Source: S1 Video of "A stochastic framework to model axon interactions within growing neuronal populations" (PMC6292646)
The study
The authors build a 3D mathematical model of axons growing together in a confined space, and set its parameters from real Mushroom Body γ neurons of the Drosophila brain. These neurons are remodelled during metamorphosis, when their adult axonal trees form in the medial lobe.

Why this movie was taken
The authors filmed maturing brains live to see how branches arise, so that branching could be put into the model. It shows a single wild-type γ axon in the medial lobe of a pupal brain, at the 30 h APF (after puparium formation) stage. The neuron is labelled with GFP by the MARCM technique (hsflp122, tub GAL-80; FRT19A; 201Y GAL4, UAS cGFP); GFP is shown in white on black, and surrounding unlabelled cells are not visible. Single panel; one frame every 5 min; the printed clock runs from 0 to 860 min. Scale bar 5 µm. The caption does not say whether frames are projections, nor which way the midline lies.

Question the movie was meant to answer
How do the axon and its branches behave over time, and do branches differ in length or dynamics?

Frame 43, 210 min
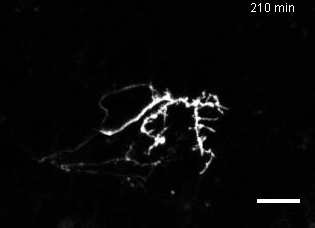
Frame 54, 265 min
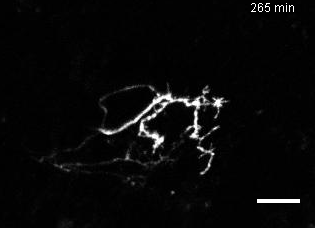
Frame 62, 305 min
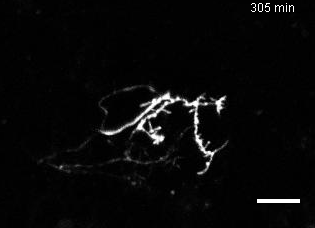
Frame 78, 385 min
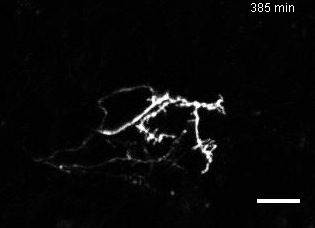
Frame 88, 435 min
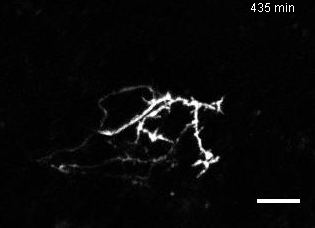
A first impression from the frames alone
The curled branch seems to zip onto its own parent shaft, moving its apparent origin proximally. Seen: at 0-60 min an open space of roughly 1 µm separates the curled branch's bend from the shaft. By 245-305 min the bend lies almost against the shaft. From about 415-440 min the first segment and shaft run as two close parallel strands with only a thin dark line between them. By 500-860 min the bend and growth cone look as if they leave the shaft directly by a short stem. The notes treat this root as unchanged. Known: axons can zipper when adhesion outweighs tension, whereas sister branches in the mushroom body usually separate through Dscam1 self-avoidance. Inference: self-adhesion or tension may be remodelling branch geometry without growth or retraction, or a bridge may have closed a loop. A tilt in depth could mimic the approach.

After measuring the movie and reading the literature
A side branch draws close to its axon
In one developing fly neuron, one side branch and its parent axon drift together over about seven hours until, in a flat view, one corner can no longer be told apart from touching, but they do not zip together, and true contact in depth cannot be tested.

What cannot be tested comes first: there is one movie, one neuron and one approaching branch, no depth information and no manipulation. Membrane contact and cause therefore remain open.

As a γ axon rebuilds its adult arbor, sister branches are expected to keep apart. The first reader saw the curled branch close in on its own shaft and proposed self-zippering that shifts its origin. The approach is real in projection. The corner of the branch goes from about 1.2 µm to about 0.4 µm from the shaft over seven to eight hours and stays near there, starting near frame 20. One neurite is 0.35-0.38 µm wide here, so touching and near-touching look alike.

The zipper is not supported. A zipper travels from a contact point and leaves a joined length behind. Here ten of ten positions reach half-closure within frames 42-52, in no order along the segment. Mid-segment, a gap of 0.85-0.9 µm stays open to the end. Shaft and branch contribute about equally, and the branch meanwhile loses and grows arms, so this is not remodelling without growth or retraction.

The shifted origin is best read as appearance. The link between the true root and the first segment is present in all 173 frames. The link on to the bend dims against the shaft in frames 91-130, when a direct stem looks stronger, and later matches it. An added contact cannot be excluded.

Some results go against this reading. Near the root, the gap is mostly unresolved in frames 131-173. Fine strands fill that space in the images, but brief closure there is possible. Shaft and branch fluctuations neither show nor exclude coupling. Both gaps reopen slightly late.

Depth could still mimic part of it. Nine landmarks change by at most 6% across the shaft direction, against a 42-60% loss of gap, so uniform flattening fails. Registration of projections may hide tilt, and parallax remains at about 25%.

The source text uses the video only to distinguish branch types. S4 Fig, its only figure of this experiment, was unavailable. The nearest opened paper describes adhesion-tension zippering between separate axons in culture (PMC5478281). What is left as new is one example of approach to the parent shaft without a zipper.

Verdict: a modest single-branch shape change, most likely bending and relaxation (about 60%, inferred), with local adhesion about 10%.

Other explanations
1. Depth parallax, about 25%. Not testable without the z-stacks (0.8 µm steps; drift corrected by affine registration of projections; that this movie is such a projection is inferred). A fit to nine hand-chosen landmarks gives -1% to +6% change across the shaft direction (residual 1.5-2.1 px, about 0.2 µm), and the faint arc-to-shaft distance changes only from 3.95 to 3.72 µm, versus a 42-60% loss of gap. Uniform flattening therefore fails, but registration may have hidden tilt and parallax stays open.
2. Local adhesion at the corner, about 10%. For: 0.38-0.48 µm there for about 7 h. Against: no spread; no clear coupling afterwards.
3. Progressive self-zippering, about 3%: simultaneous closure at 10 of 10 positions; only the late root-side loss leaves room.
4. Bridge, fusion or re-rooting, about 2%. For: direct link exceeds the off-shaft link in 90-100% of frames 91-130. Against: that link returns to 110 and the root link is never lost. An added contact closing a loop is not excluded.
5. Display artefact: minimum frame difference 2.7, so no repeated frames; saturation falls from 2.7% to 1.3% of pixels, which would widen a gap.

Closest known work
Nearest: PMC5478281 (opened). Axon shafts in mouse olfactory explant cultures zipper as adhesion competes with tension. Same: shafts approach without tip growth. Different: separate axons on a 2D substrate, moving vertices, adherent segments. What is left as new: one projected example of a branch approaching its own parent shaft in a fly brain explant, without a zipper.
PMC8843091 (opened): retrograde shaft zippering in the C. elegans embryo, between different neurons.
PMC2959082 (opened) and PMC9417601 (opened): Dscam1 segregates mushroom body sister branches; a corner at the resolution limit does not contradict this.
PMC7197873 (opened): γ-neuron regrowth, filmed in culture; passages read do not describe shaft approach.
PMC6565635 (opened): γ-axon remodelling; nothing relevant in the passages read.

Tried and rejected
- Zipper front: half-closure times unordered at 10 of 10 positions; late root-side loss at x=154-156 counts the other way.
- Tilt: nine landmarks, whole-pixel tracking, small strain, arc-to-shaft check; limited by prior registration.
- Re-rooting: link strengths with the shaft masked. Direct-link threshold gave early false positives (frames 5, 6, 16, 17).
- Coupling: inconclusive.
- Enclosed dark area: threshold-dependent and spoiled by filopodia.
- Peaks at x=144-148 in frames 1-13 pick filopodia (0.8 µm) and were not used.
- Corner gap reopens slightly (0.38 to 0.47 µm) and mid-segment gap too (0.84 to 0.93 µm).

